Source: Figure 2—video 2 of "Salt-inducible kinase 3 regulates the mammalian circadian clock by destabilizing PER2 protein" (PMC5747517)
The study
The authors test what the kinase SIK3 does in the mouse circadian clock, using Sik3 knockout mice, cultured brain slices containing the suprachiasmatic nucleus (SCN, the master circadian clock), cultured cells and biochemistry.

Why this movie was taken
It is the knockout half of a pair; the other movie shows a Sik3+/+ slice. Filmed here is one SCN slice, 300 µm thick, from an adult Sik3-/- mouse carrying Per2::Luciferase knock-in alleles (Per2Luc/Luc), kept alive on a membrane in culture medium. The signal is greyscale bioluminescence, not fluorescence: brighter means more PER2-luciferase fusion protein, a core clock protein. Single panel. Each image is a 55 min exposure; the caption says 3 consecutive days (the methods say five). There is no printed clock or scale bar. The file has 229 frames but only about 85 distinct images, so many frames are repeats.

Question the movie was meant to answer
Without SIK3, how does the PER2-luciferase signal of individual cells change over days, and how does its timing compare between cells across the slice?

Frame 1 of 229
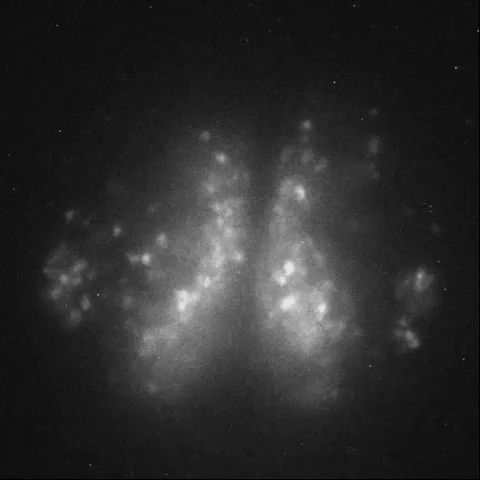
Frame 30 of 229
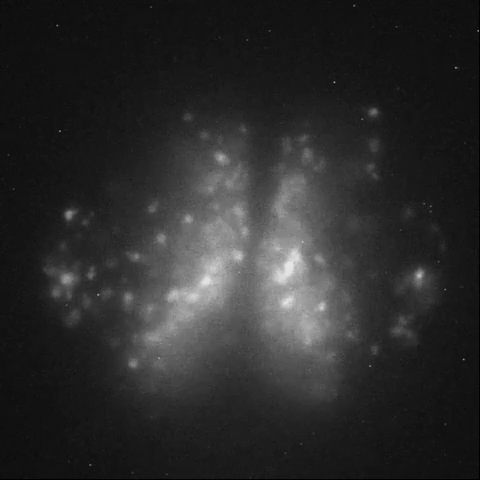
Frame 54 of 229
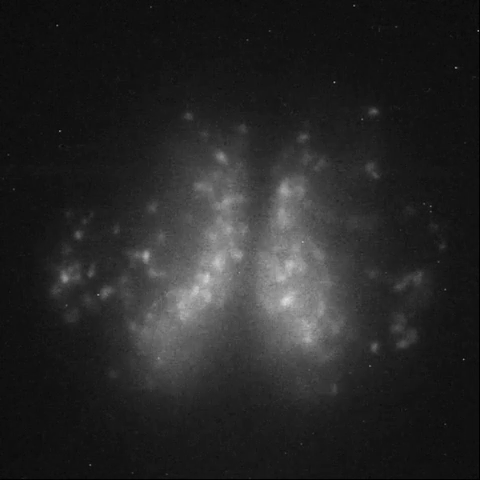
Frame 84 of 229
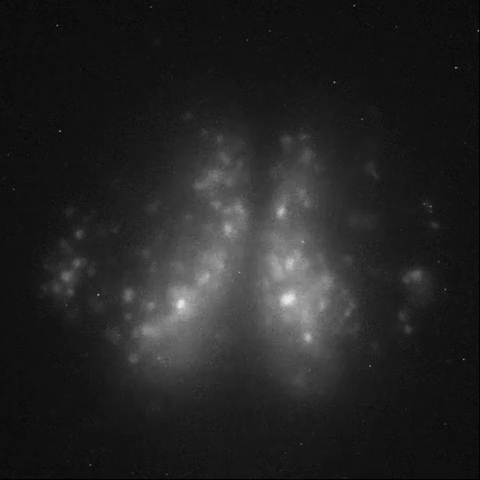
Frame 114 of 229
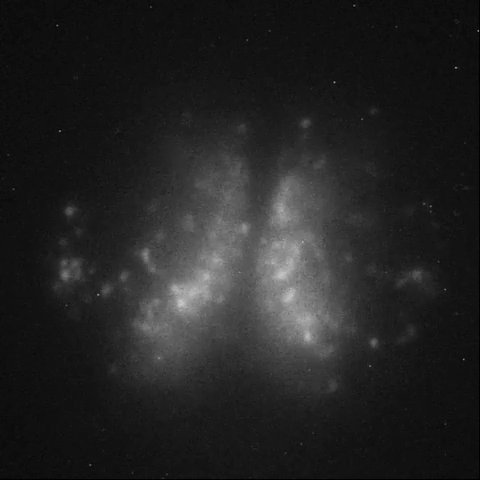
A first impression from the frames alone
The PER2 crest seems to move from ventrolateral to dorsomedial in successive cycles, while the opposite nucleus ends its cycle at its ventral edge. Seen: in the banded nucleus the PER2-rich zone lies mid-ventrally at frame 1, nearer the ventricle by 20-46 and in the dorsomedial strip by 54-78. It is mid-ventral again at 117-123, then medial at 143-149. It is mid-ventral once more at 181-194, then reaches the ventricular end by 214-220, with dorsal clusters gaining by 227. In the other nucleus the central column is high first (about 173), and the ventral-edge group stays high later (188-194). Established: published wild-type slices usually show PER waves starting dorsomedially and ending ventrolaterally. Inference: the banded nucleus may run a reversed phase gradient, so order survives but is wrongly directed. Sequential peaks of unrelated cells could mimic a wave, and slice angle could change its apparent direction.

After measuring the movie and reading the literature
No consistent reversed clock wave without SIK3
In the one SIK3-less brain-clock slice filmed, the bright band on one side wobbles back and forth instead of marching steadily the wrong way, which fits neighbouring cells being out of step, although a weak wave hidden in that scatter cannot be excluded.

The reader proposed that in a SIK3-deficient SCN the PER2 crest runs backwards, ventrolateral to dorsomedial, in successive cycles. I reduced the movie to 85 distinct images, corrected a smooth 9.7-pixel drift and measured the crest in the left nucleus.

Two tests came out against strong statements of any kind. A gradient-only test found an injected 8-hour wave in 55 of 60 trials at 4 h scatter but only 23 of 60 at 6 h, and the real spots are probably at least that scattered. And the ventrolateral 'antiphase patch' that I favoured at first is not significant once I allow for having picked it from the map (p=0.31; 0.16-0.81 over five periods).

What is seen: on a 44-step path the crest stays between steps 13 and 18. Of six checked moves, the medial shift in frames 1-46 is real, two are partial, and three are absent or opposite. In the right nucleus the centre leads the ventral patch in 3 of 3 cycles, by 2-5 images, as the reader said, though the ventral edge is inconsistent.

Is there a reversed gradient? The 38 rhythmic left spots show none beyond chance (p=0.35). The best fits in the reader's direction span 5.5-9 h but reach only p=0.16-0.34. Blurred tissue glow points the other way, medial first, in 5 of 5 windows, but breaks up when glow is subtracted. The measures disagree in sign, and none gives a stable wave.

The wobble is better explained by neighbours out of step. Ventrolateral peaks at images 6, 30, 51 and 75 partly alternate with medial peaks at 15, 40 and 63, yet medial tissue also peaks at 49 and 74. Eight of 11 ventrolateral spots, but also 11 of 27 others, lie opposite the medial phase.

The one wild-type slice is nearly synchronous (order parameter 0.97-0.99), with a shallow gradient keeping its sign each cycle, ventral and medial slightly first if image top is dorsal (orientation inferred). So ventral-first order need not be a knockout trait, and published slices differ in direction too.

The paper reports varied phases and desynchronization, and Figure 2g already plots a left ventrolateral patch at extreme acrophases. Clusters and splitting are known in other weakly coupled SCN slices.

Conclusion for this slice: early medial shift seen, repeated reversed march not seen, weak wave not excluded. The cause and any role of SIK3 in spatial order are untested.

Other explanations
1. Reversed (ventrolateral-first) wave, about 10%. For: real medial shift in frames 1-46; ventrolateral peaks precede medial ones by 9-12 images; the best fitted spot gradient between 0 and 13 h has the reader's sign at all five periods tried (5.5-9 h). Against: none of those five fits is significant (p=0.16-0.34); blurred strip slopes run medial-first in 5 of 5 windows; 3 of 6 crest steps fail. Not excluded.

2. Ordinary dorsal-first order, stretched, about 10%. For: blurred phases dorsal about 8-10, medial about 15, mid-ventral 20-25, ventrolateral about 0, and 5 of 5 blurred windows. Against: it breaks up after glow subtraction, and the opposite-sign spot fits are no better (p=0.40-0.97).

3. Discrete ventrolateral group near antiphase in this slice, a special case of the best explanation, about 35%. For: four peaks about 23 images apart; shown in Figure 2g. Against: corrected p=0.16-0.81; coincident medial peaks at 49 and 74; its phase slides from 5.0 to 24.7 across windows, so the relation is not fixed; nearby left ventral squares correlate only -0.31, -0.25 and 0.00 with the medial patch.

4. Drift, focus, bleaching or display alone, about 1%: smooth, one-way and corrected or detrended.

5. Slice angle: could change apparent order; not testable with one knockout slice.

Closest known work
Nearest: PMC5747517 (opened; source paper). Same slice, desynchrony reported and acrophases mapped. Left as new: only the check that the apparent reversed crest is not a consistent wave.
PMC6301697 (opened): PER2::LUC slices with Cry1/Cry2 loss. Same: weak coupling gives coexisting rhythms; left-right splitting in 2 of 8 neonatal double-knockout slices, few local clusters without VIP receptor. Differs: other genes; not a ventrolateral group.
PMC3162606 (opened): rat slice with regular dorsomedial-to-ventrolateral waves, the ordinary direction.
PMC3017566 (opened): mouse PER2::LUC maps; cites earlier dorsal-to-ventral and ventral-to-dorsal gradients, so a ventral-first order would not by itself be abnormal.
PMC9578605, PMC8479135, PMC5290527 (search openings only): regional periods in rat SCN; Cry-deficient SCN.

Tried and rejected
Phase maps, whole movie and per window; strip kymographs with and without glow subtraction; any-direction wave test; first injection control, which mixed synchrony with gradient and was replaced by a gradient-only control; patch test over five periods with scan correction, which removed my earlier claim of a distinct antiphase patch; distance-matched patch correlations; neighbour similarity. First drift attempt failed on a software argument, repeated in a check. Wild-type gradient per cycle. Five literature searches on waves, antiphase and Cry loss, and one on SIK3 gave no direct SIK3 match beyond the source paper.

